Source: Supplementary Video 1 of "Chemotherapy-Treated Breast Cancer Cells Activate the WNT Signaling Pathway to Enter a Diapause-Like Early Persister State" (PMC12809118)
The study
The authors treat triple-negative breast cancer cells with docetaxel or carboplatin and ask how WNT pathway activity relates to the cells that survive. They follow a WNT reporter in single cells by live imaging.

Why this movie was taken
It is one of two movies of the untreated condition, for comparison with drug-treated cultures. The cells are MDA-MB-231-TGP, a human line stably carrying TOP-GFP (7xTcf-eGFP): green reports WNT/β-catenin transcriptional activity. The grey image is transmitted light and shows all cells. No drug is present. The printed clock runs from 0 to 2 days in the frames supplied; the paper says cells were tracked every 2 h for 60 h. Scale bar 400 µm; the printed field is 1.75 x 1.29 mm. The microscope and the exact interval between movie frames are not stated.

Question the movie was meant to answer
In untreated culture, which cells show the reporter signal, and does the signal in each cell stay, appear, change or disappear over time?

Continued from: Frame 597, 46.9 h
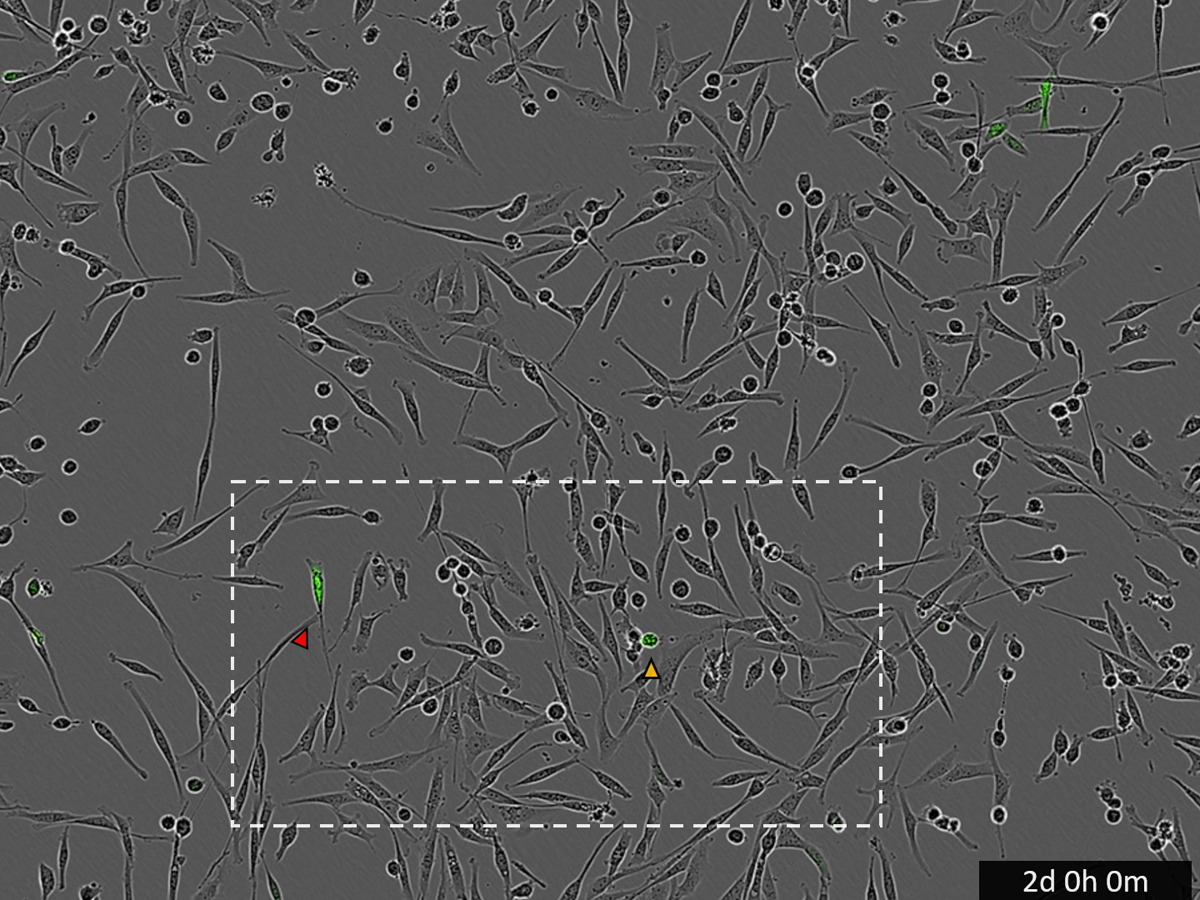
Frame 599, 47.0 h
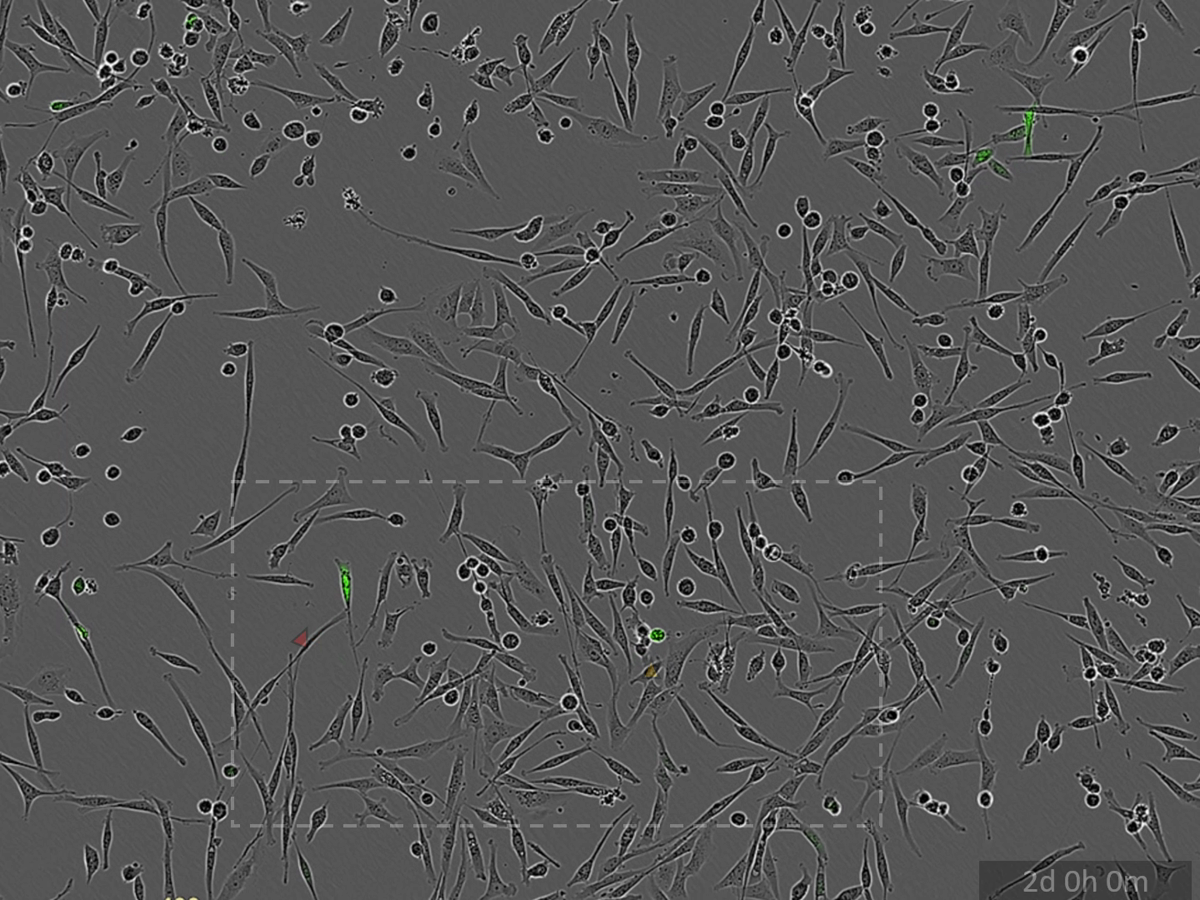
The culture has spent no further biological time: the clock still reads 48 h, and the cells keep the same shapes and contacts while the view widens. Apparent shrinkage and shifts of the marked cells are therefore not rounding or migration. The red-marked cell is the same spindle with its long trailing process, and the yellow-marked cell the same single sphere, both with TOP-GFP.

The wider view reveals a reporter-positive cell in a clump of round cells near the upper-left edge. It could be the spindle followed to 46 h, but that would need a journey of about 140 µm in 2 h, so whether that spindle moved or faded stays open. Roughly fifteen cells now show some signal, against four or five at the start, though about half are faint. Most cells remain undetectable. Because total cell number has probably risen too, more positive cells need not mean a larger active fraction, and inheritance, new TCF-driven activation and immigration remain unseparated for most of them.

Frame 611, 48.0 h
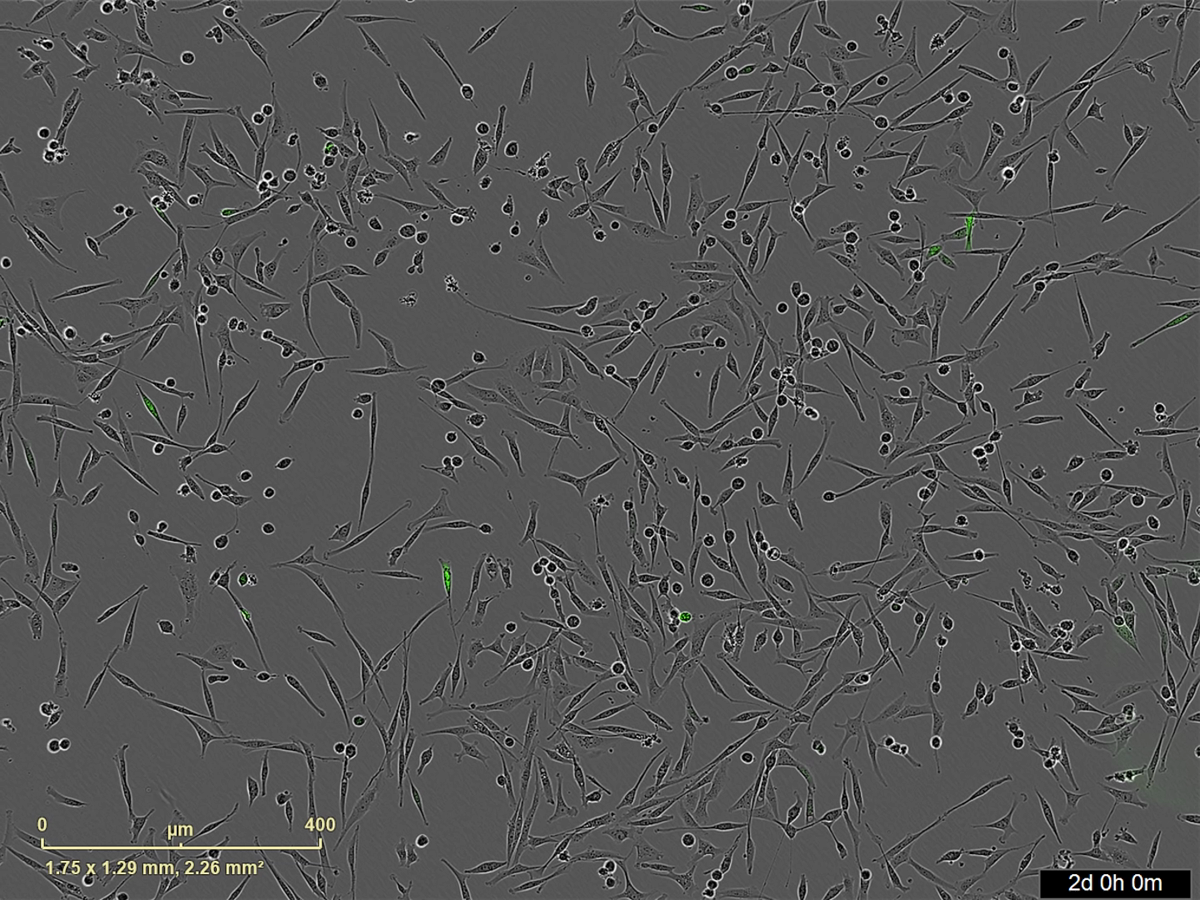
The culture spends no further biological time: the clock stays at 48 h and the cells keep their shapes and contacts as the view widens. The newly visible TOP-GFP cells, including a bright spindle toward the left, thin cells in the upper-left cluster and a spindle and a spread cell near the right edge, were already positive outside the view.

About twenty cells, roughly half of them faint, now carry signal across the full field, against four or five at the start. Cells cover about twice as much of the field as at 0 h, so the positive minority has grown somewhat more than the culture, if weak signals are real. The off-view cells' histories were not followed, so activation, inheritance and immigration remain unseparated for them. The diffuse glow at the lower right has no clear cell outline and is not counted.

Without drug, then, both marked cells retain the reporter for 48 h through migration and repeated rounding, probably with some continued β-catenin/TCF-driven synthesis. An upper-right group gained signal inside the view, while most cells remain undetectable. A few weakly positive cells fell below detection after rounding and probable division, but dilution and flattening could account for that, so switching off was not clearly shown.

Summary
WNT signalling stabilises β-catenin, which joins TCF/LEF to drive transcription; TOP-GFP reports this with a lag, and stable GFP can outlast the signal. At 0 h a sparse culture of spindle-shaped MDA-MB-231 cells contains only four or five reporter-positive cells among a few hundred. The two marked cells start as near neighbours and stay positive whenever resolved through 48 h, while behaving differently. The red-marked cell is round at 10–12 h, elongated again by 14 h, then crawls, jumps about 120 µm at 22–24 h, nearly stalls to 34 h and crawls again. The yellow-marked cell is a sphere at 14–18 h, starts to re-attach at 22 h, is round at 24–26 h, spreads at 28 h, is a sphere at 34–36 h, a spindle at 38–42 h and round once more from 44 h. Neither yields two visible positive daughters. At the upper right, signal first appears at 22–24 h; a faint pair there strengthens about fourfold from 34 to 42 h, and neighbours become positive by 48 h. By then cells cover about twice the area, many more are round, and about twenty carry signal, half of them faintly; most remain undetectable.

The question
Largely answered for a few cells. A rare minority shows the reporter (0 h), and cell shape does not clearly distinguish it. In the two marked cells the signal persists for 48 h; their total signal when spread is about the same early and late. Signal also appears: the upper-right pair gains it inside the view (22–48 h). The authors' companion recording of this same field, labelled de novo WNT activation, tracks this pair from unlabelled cells at 0 h, although linking cells across 2 h gaps, especially around 24 h, is uncertain. Signal can also fall below detection: a spindle becomes weakly positive by 14 h, forms a positive doublet at 16 h and is barely detectable by 18 h, and a bright sphere at 30 h leaves only traces by 32 h. Dilution at division and flattening may explain these losses, so pathway shut-off is not shown. Rounding inflates brightness, GFP decays slowly and few cells are tracked, so switching rates and the active fraction cannot be estimated.

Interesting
First, neither marked cell visibly divides in 48 h while the culture grows denser, and neither loses half its signal. Reporter-active cells might cycle slowly, and lack of dilution could itself preserve GFP; other work found Wnt-reporter-negative lines from MDA-MB-231 enriched for proliferation-related programmes (PMC13194965). Yet weaker positive cells here apparently do divide. Confidence is low, with two cells and 2 h sampling. Track many positive and negative cells with a nuclear label and FUCCI, alongside a destabilised GFP.

Second, the yellow-marked cell repeatedly rounds and re-spreads. Unstable adhesion or failed mitosis could explain this; the reversals are fairly certain, the cause is not. Image integrins, DNA and tubulin, and compare matched negative cells.

Third, at the upper right a spindle already lying unlabelled beside the bright pair at 42 h is positive by 46 h. Local WNT ligand, contact or coincidence could produce this; shared ancestry remains possible for the pair itself. Vary seeding density, block WNT secretion with a Porcupine inhibitor, trace lineages, and include a mutant-TCF-site (FOP) reporter to exclude autofluorescence or nonspecific expression.

